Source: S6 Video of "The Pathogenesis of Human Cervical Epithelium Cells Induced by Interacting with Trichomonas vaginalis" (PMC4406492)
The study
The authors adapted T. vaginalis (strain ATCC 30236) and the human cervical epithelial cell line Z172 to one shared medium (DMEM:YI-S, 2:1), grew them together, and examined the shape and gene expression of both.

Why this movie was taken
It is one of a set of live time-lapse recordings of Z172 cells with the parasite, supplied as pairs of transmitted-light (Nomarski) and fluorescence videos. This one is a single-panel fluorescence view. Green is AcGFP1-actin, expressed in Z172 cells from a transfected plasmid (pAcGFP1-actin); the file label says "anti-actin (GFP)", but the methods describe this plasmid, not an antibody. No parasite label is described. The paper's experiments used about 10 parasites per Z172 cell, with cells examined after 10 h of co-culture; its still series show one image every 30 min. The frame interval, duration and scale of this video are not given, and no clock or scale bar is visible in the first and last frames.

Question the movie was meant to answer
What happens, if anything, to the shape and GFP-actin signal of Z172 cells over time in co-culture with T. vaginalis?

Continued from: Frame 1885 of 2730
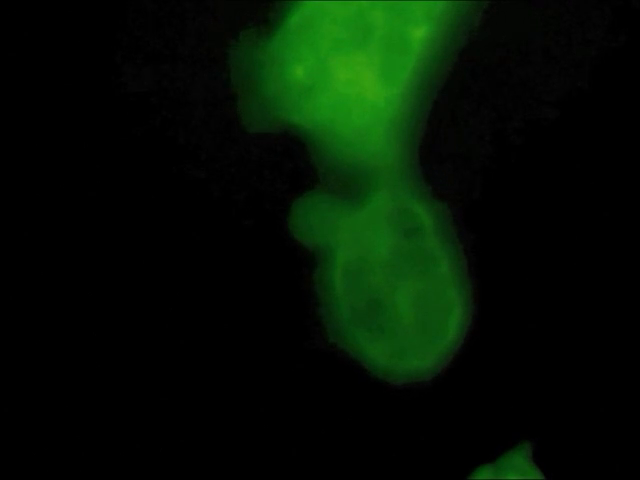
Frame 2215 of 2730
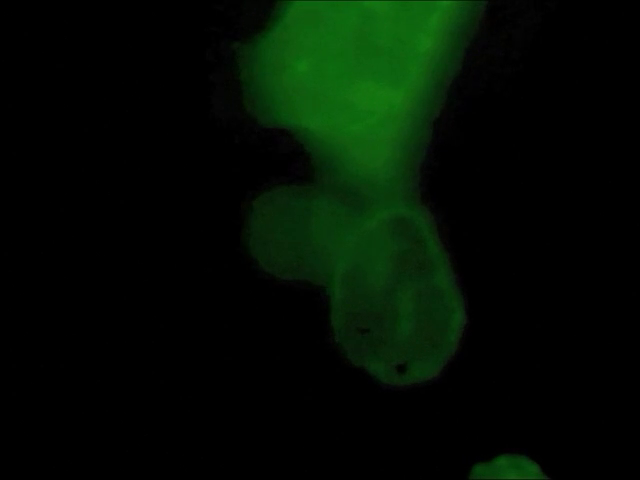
The central cell's bleb keeps enlarging instead of retracting, so the cell is probably losing control of its volume or cortex. The lobe stays nearly constant at first, then swells in stages to about twice its diameter; the paired transmitted-light view shows a smooth, clear blister with an intact outline. It dims without gaining an actin rim, while the old cortical arc remains visible across its neck. Membrane has probably detached from that cortex, letting fluid and soluble actin flow through. In other cells, ordinary blebs rebuild a cortex and retract (PMC4632591).

The cell body keeps its width in transmitted light, so the fading skirt is loss of signal at a thin edge, not shrinkage. Small, sharply dark spots open near its base, either vacuoles or thin cytoplasm falling below display. It loses over 40% of its signal against about 28% in the upper cell, so dilution or slow leakage probably adds to bleaching. Retained signal no longer excludes membrane damage, although abrupt rupture is not seen.

The upper cell's lamella and the third cell's corner fade inward, at least partly by dimming. Bright, beaded debris passes near the upper cell, probably remnants of another expressing cell. Parasite injury is plausible, but phototoxicity remains an alternative.

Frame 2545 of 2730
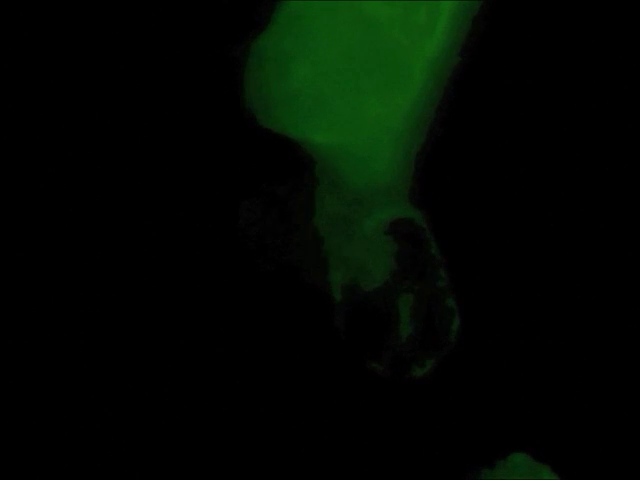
The central cell is losing its soluble actin, probably through a membrane that has become leaky. The bleb fades from its outer edge inward, yet in the paired transmitted-light view its smooth outline stays whole and expands further. The blister is therefore emptying or diluting, not retracting, and its membrane has not collapsed. In the cell body, dark areas open near the base, then below the strap, and gradually merge, while transmitted light shows the body still in place, full of granules. What remains longest is an inner rod and broken pieces of cortex, as expected if filament-bound actin stays behind while monomer escapes.

The dark areas have ragged, blocky borders, so thin cytoplasm is partly dropping below the display threshold, and the small spots near the base were probably the start of this. The cell body loses about four fifths of its signal while the upper cell loses about a quarter, too large a difference for bleaching alone if both are lit alike.

Slow loss with continued swelling fits progressive permeabilisation better than sudden rupture, and matches the authors' label, cytolysis. *T. vaginalis* can damage host membranes, but no parasite is attached at this time and phototoxicity remains possible.

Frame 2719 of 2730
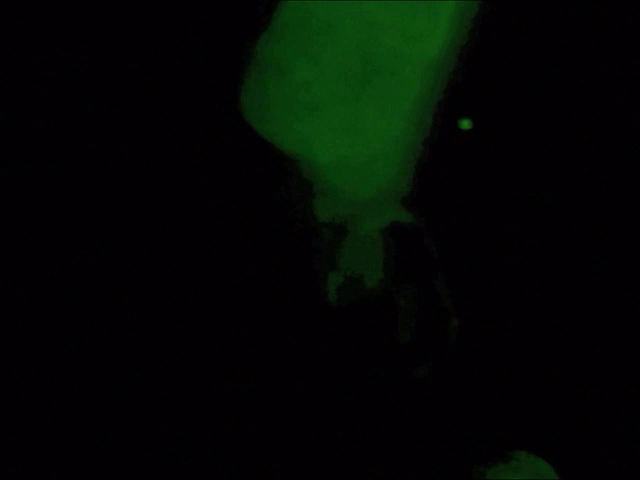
The central cell has now lost almost all detectable actin, yet its swollen outline persists. The bleb's last signal disappears, but the paired transmitted-light view shows it as a large, clear blister, still slightly growing beside a granular cell body. The inner rod and cortical pieces fade in place, so filament-rich remnants are also breaking down, leaking or bleaching. A dark patch opens near the strap and leaves a narrow stub; its blocky borders suggest a display threshold rather than a tear. The upper cell loses only about a tenth of its signal, so leakage from the central cell is likely; parasite injury and phototoxicity remain unresolved.

The upper cell's concave lower flank straightens as its shoulder bulges, and transmitted light shows a wider bulge than the actin signal does. An untransfected neighbour also forms smooth blebs at its edge, so damage is not confined to cells overexpressing actin.

The bright, rounded body with internal foci that passes briefly coincides with a motile, pear-shaped parasite. Its glow is probably host material taken up or carried, though autofluorescence is not excluded. The small particle near the upper cell seems to lodge there only because the last images are held still; live recording ends near frame 2670.

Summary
Epithelial cells hold their shape by balancing actin-driven spreading and adhesion against cortical tension; a sealed membrane keeps unpolymerised actin inside. AcGFP1-actin reports filaments and soluble actin together. Times are frame numbers, because the interval is unknown, and recording breaks near 366 and 1521 hide unknown lengths of time. The authors title the sequence "Cytolysis", and a paired transmitted-light recording of the same field shows the parasites.

From 79 to 361 the cells stayed spread. Apparent loss and return of contact between the central and upper cells followed brightness changes shared by all cells; the sheet between them stayed whole. Up to three parasites sat on the central cell at once. From 366 to 1039 it narrowed progressively, built a nearly continuous actin rim and separated from the third cell; parasites pressed on its shoulder until about 756 and were gone from it by 823, apart from brief contact near 900. Its dense actin then thinned while its cytoplasm turned granular, from about 1150 through 1513.

The cell widened slightly before a bleb emerged near 1856. The bleb doubled in diameter by 2215 and kept growing to the end, while its actin signal disappeared. By 2719 the cell had almost no signal but still had an outline; the upper cell, though dimmer, stayed clearly visible.

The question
The movie largely answers what happens to the cells, but not why. The central cell goes from spread and connected (79 to 361) to narrow and actin-rimmed (823), then granular with weaker foci (1321 to 1597), swollen with a bleb (1885 to 2215) and almost without signal (2545 to 2719). From 1885 to 2545 its body lost about 90% of its signal and the upper cell about 45%, so bleaching alone is unlikely. Swelling, a blister that never retracts and loss of actin from a persisting outline fit cytolysis by a leaking membrane. The paired view shows parasites on this cell early and none attached when it blebs, so a delayed effect of contact is plausible, but no uninfected control is included and phototoxicity remains possible. Leakage and death are inferred, not tested with a dye.

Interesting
First, the bleb enlarged without gaining an actin rim, and its membrane went on expanding while its signal vanished. Cortical repair probably failed and the contents were diluted or leaked. I am confident of the sequence, less of the cause. Membrane and myosin reporters with a dye-entry assay, with and without parasites, would test it.

Second, injury seems delayed. Parasites left before the cytoplasm turned granular and the bleb formed. Secreted parasite factors, lasting membrane damage from contact, or light could explain this; confidence in the order is high, in the cause low. Washing parasites away at set times, with labelled parasites and unlit controls, would separate these.

Third, several bright bodies coincide with moving parasites (about 531, 706 and 2576). Parasites may take up or carry host actin, perhaps from the shoulder they pressed on before 500. Confidence that the signal is on or in parasites is moderate to high, in uptake low to moderate, because autofluorescence was not checked. Parasites kept with non-expressing cells would be the control.

